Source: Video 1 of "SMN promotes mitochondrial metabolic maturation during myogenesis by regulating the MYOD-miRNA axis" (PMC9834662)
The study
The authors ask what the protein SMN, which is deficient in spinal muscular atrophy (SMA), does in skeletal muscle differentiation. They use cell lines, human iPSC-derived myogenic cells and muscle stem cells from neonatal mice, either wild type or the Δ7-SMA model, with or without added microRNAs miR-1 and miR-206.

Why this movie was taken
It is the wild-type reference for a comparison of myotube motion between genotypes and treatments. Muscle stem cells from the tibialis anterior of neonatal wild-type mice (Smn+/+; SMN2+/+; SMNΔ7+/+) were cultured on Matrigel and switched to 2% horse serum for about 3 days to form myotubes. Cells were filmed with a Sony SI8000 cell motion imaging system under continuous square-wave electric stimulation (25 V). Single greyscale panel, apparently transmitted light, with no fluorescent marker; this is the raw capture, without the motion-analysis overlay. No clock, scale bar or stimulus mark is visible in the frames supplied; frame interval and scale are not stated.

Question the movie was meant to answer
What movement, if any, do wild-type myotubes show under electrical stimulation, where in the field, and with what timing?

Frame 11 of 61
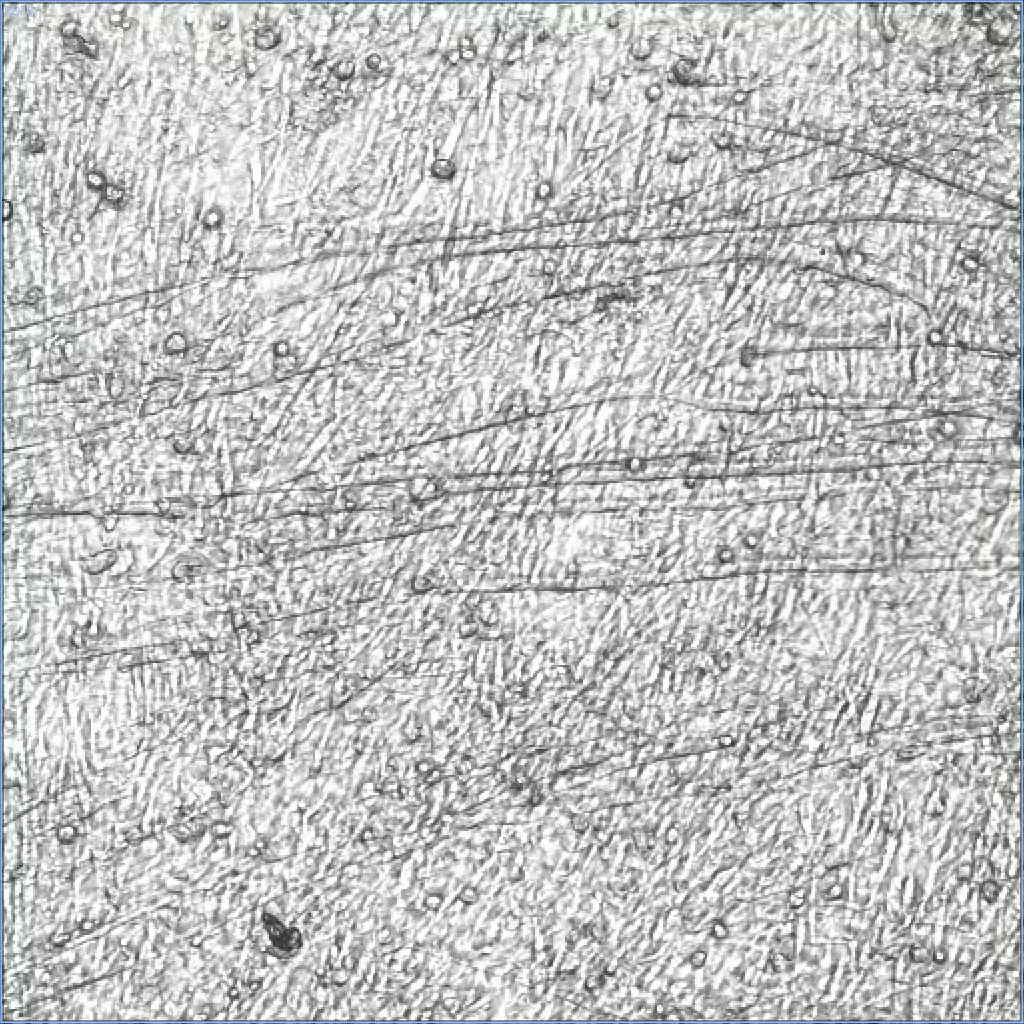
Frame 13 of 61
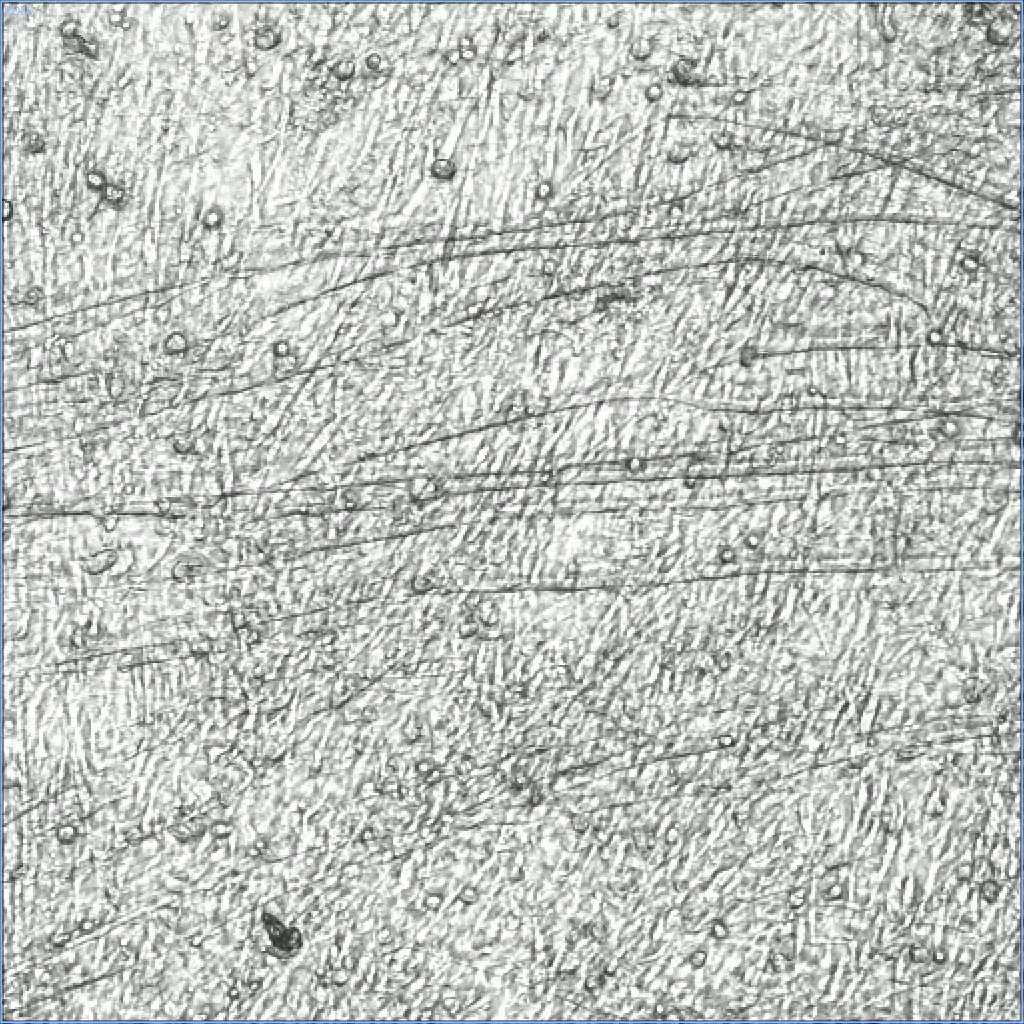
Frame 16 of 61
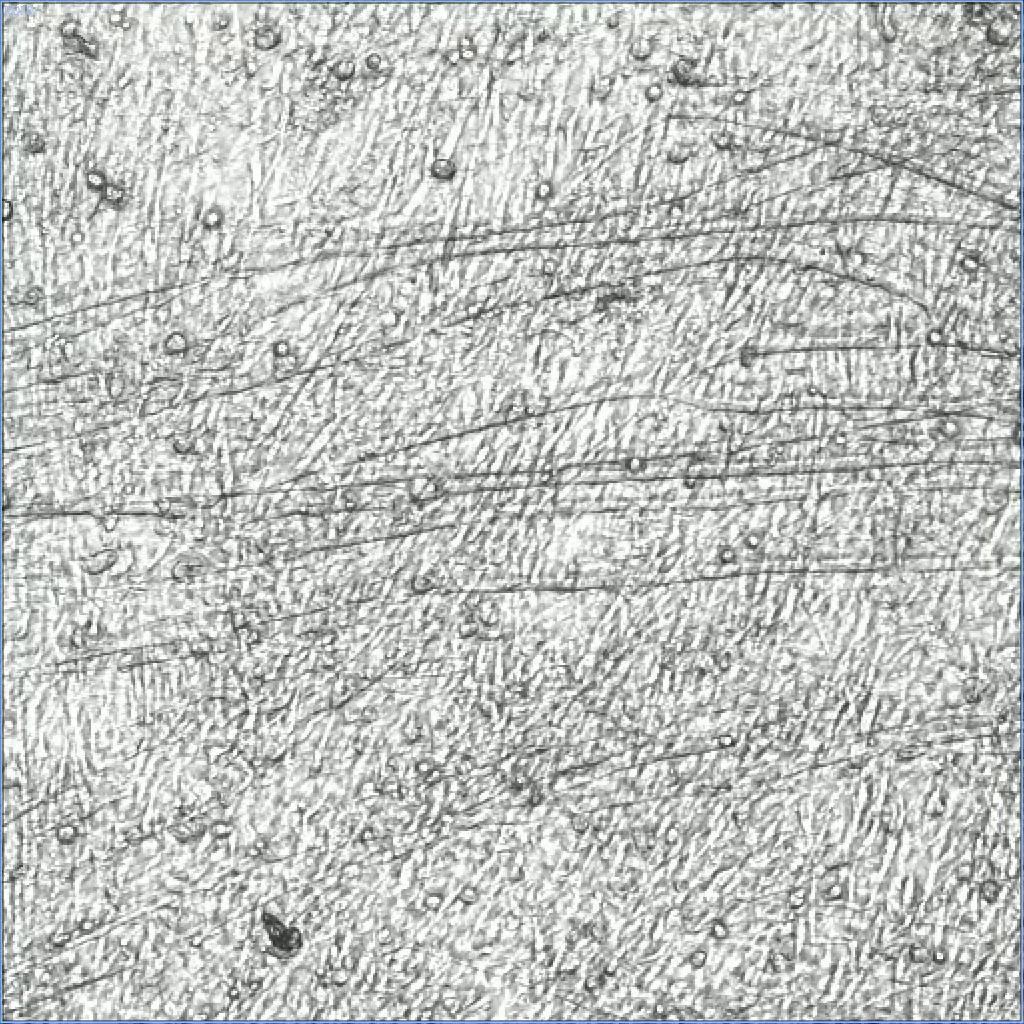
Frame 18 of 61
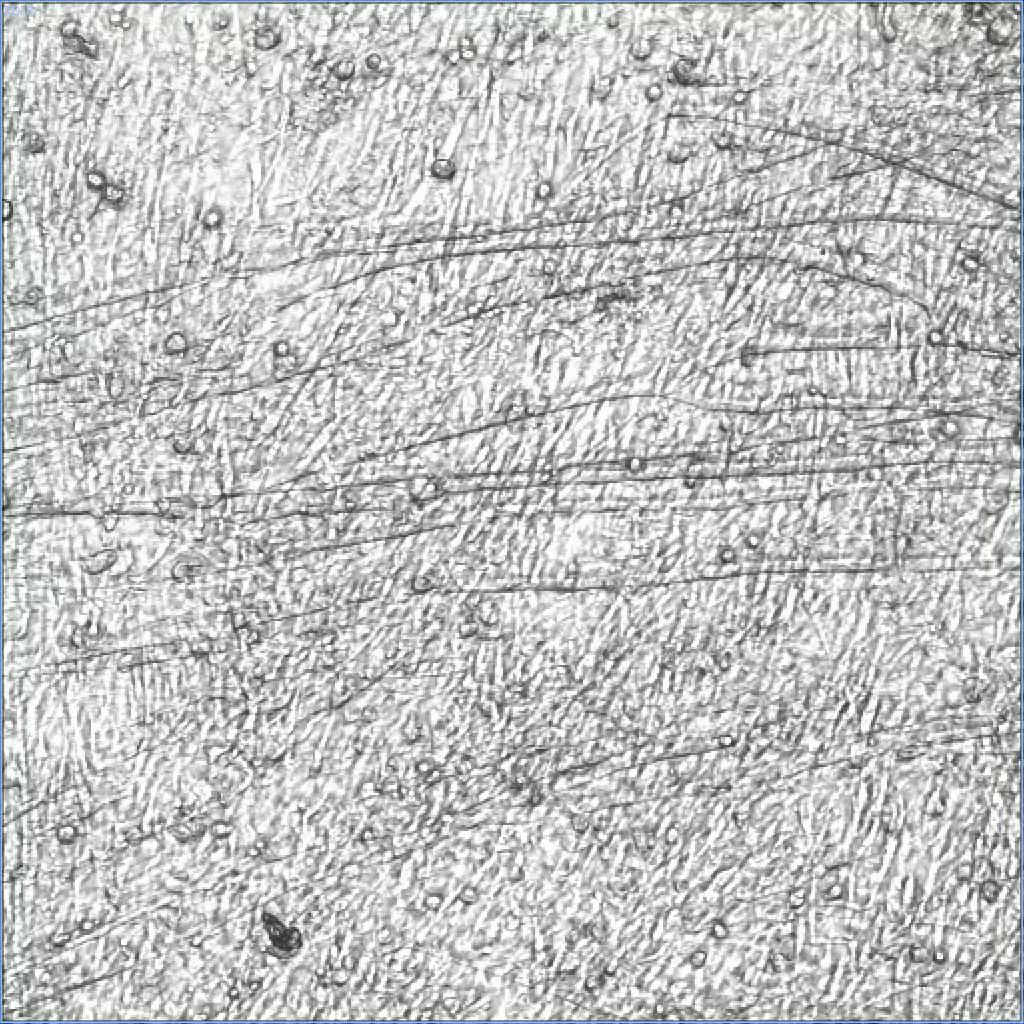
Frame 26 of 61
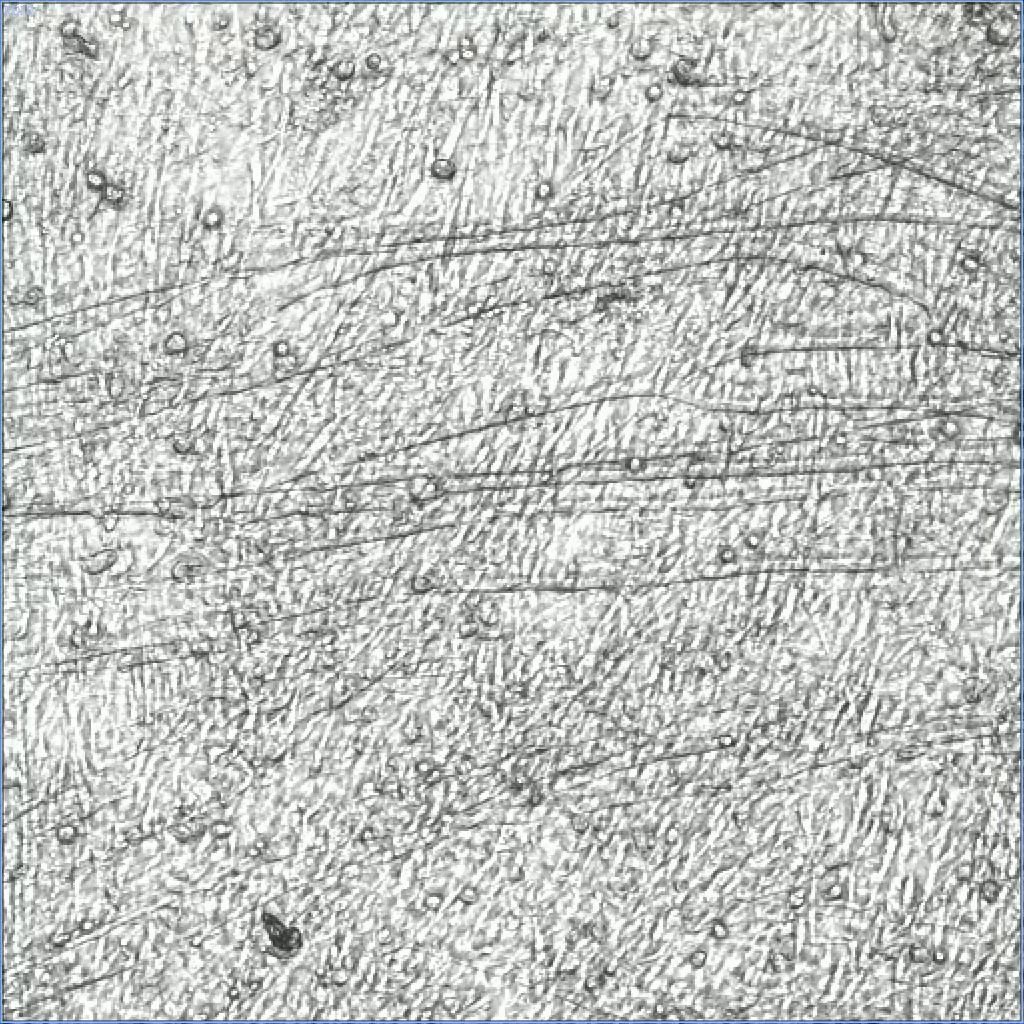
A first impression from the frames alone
Separate myotubes contract together four times, with spacing that fits one clock of between 16 and 16.5 frames. Seen: the same myotubes start moving together at frames 11, 27, 43 and 60, reach similar peaks and return after the first three. Opposite movements at the two bundle ends exclude stage drift. Inference: the uneven 16, 16, 17 spacing does not need a variable rhythm. A fixed period slightly above 16 frames, sampled by whole frames, gives these onsets. It also explains why the first visible step at frame 43 is only about a third of the full shift while frame 60 already shows a large one. Spontaneous beating would be expected to wander more, but pulses are unmarked and four onsets are few.

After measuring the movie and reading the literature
Cultured muscle fibres twitch together to one beat
In one electrically stimulated dish, young mouse muscle fibres twitch almost at the same moment four times, with spacing that fits one steady beat of about 16.5 frames; following the stimulator is the likely cause but could not be tested because the pulses were not recorded.

The cause could not be tested: no pulse times, no stimulus-off film, and none of three other cultures repeats the same clean beat. What is seen is narrower. In one wild-type field, four of four twitches are shared by all eight tracked moving regions, which start within about half a frame of one another and reach similar peaks; recovery is near complete after the first three and the fourth is cut off. The bundle ends move in opposite directions and two control areas stay within 0.045 pixel, so this is not stage drift. Some regions, such as background and debris, are probably carried by neighbours.

The reader's point that one clock fits is supported. V1 onsets allow 16.01-16.49 frames, and the authors' motion-analysis film of the same field, V2, with fast phases at 10, 27, 43 and 60, allows 16.34-16.99. The first onset is probably frame 10, smeared by compression in V1, but tracking inside V2 failed to settle it. The fit is not perfect: half of the first-to-third interval is 16.2-16.4 frames, half of the second-to-fourth 16.5, leaving up to about half a frame of scatter. V2 heatmap area alternates 36, 20, 34, 17%, while V1 upper-pair peaks do not alternate, as expected if every second twitch is sampled at the same phase.

External pacing is the likely cause (about 83%). Stimulation is part of the design; plotted wild-type traces spike about every 1.1 s by my reading, stop before the recording ends, and keep their grid after one extra spike. Fifteen frames per second would link the two, but this is inferred. Evidence against: V3 shows no significant recurrence; V5 and V7 show weak recurrence at 16-17 frames; V8, the companion of V7, has eight uneven events with no lock to 16.5 frames, though they fit a 5.5-frame grid in an after-the-fact test. The pulses may thus be faster than the twitches or differ between films. Fig 7M is also denser than this film. A tight spontaneous rhythm stays possible: with 5% interval variation, half of simulated runs look this even.

Pulse-locked twitching was shown with on-off control in C2C12 cells (PMC3534077), so this is the assay working. What is left is technical: in this film, frame sampling changes heatmap area almost twofold between successive twitches, so single heatmap frames are a poor measure of strength. Deciding tests: the pulse log against the uncompressed recording, stimulus off, and other rates.

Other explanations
(1) Spontaneous but tightly coupled beating (about 12%): simulated rhythms with interval CV 5% stay within one frame in 52% of runs, CV 10% in 20%, CV 20% in 5%, so the regularity alone excludes only loose rhythms. Against: near-simultaneous onset, steady 1.1 s grid in plotted WT traces. (2) Paced, but not one pulse per twitch (about 20%, a variant of the best explanation): V8 events lock to a 5.5-frame grid, one third of 16.5 (R 0.75, p 0.003; three periods tried after seeing the data, so weak). The tubes here could answer every third pulse, or rates could differ between films. (3) Some regions carried by neighbours (likely for background, which moves x -0.5 to -0.7 px, and the debris; under 5% as the whole story): focal hot spots on several tubes and opposite bundle-end movement argue for several active tubes, but activity was not proven tube by tube. (4) Stage jolt or flicker (<1%): control areas at most 0.045 px; mean brightness 192.3-193.0. (5) Compression makes the rhythm (<2%): it returns in V2, and quiet blocks have lag-16 acf 0.09. Compression can shift single onsets by up to about a frame.

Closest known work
Nearest, opened: PMC3534077: C2C12 myotubes under 1 Hz pulses; 'rhythmic contractile activities were synchronized with the electric pulses', tested by switching the generator on and off, with Ca2+ in step. Same: rhythmic field-wide twitching under pulses. Differs: cell line, known pulse times; here primary neonatal mouse cells and no pulse record. Left as new: only the sub-frame timing of one film and the sampling effect on its heatmap, which is technical. Also opened: PMC8534131: human iPSC myotubes, 1 Hz pulses, filmed at 15 frames/s; no timing test in the passages read. Not opened: PMC13394671 (review of C2C12 pulse settings), PMC6695424 (contractile hybrid myotubes). Lin 2019 and Hoang 2019, cited for the method, not read.

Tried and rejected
Texture tracking inside V2 failed under the overlay (jumps up to about 4 px) although its synthetic control passed, so it cannot date the first onset. String-length folding could not separate 16.0-16.9. Template lags scattered 16.45-16.9. Right-bundle fall intervals were unusable (14.4, 18.0). First tracking script failed on a software argument. Principal components of the other raw movies were dominated by slow change and encoder steps. V8 at 16.5 and 8.25 frames: no lock (p 0.99, 0.41). Folder other7, which I had not opened, was printed in a check but is not used: a check did not recognise it.

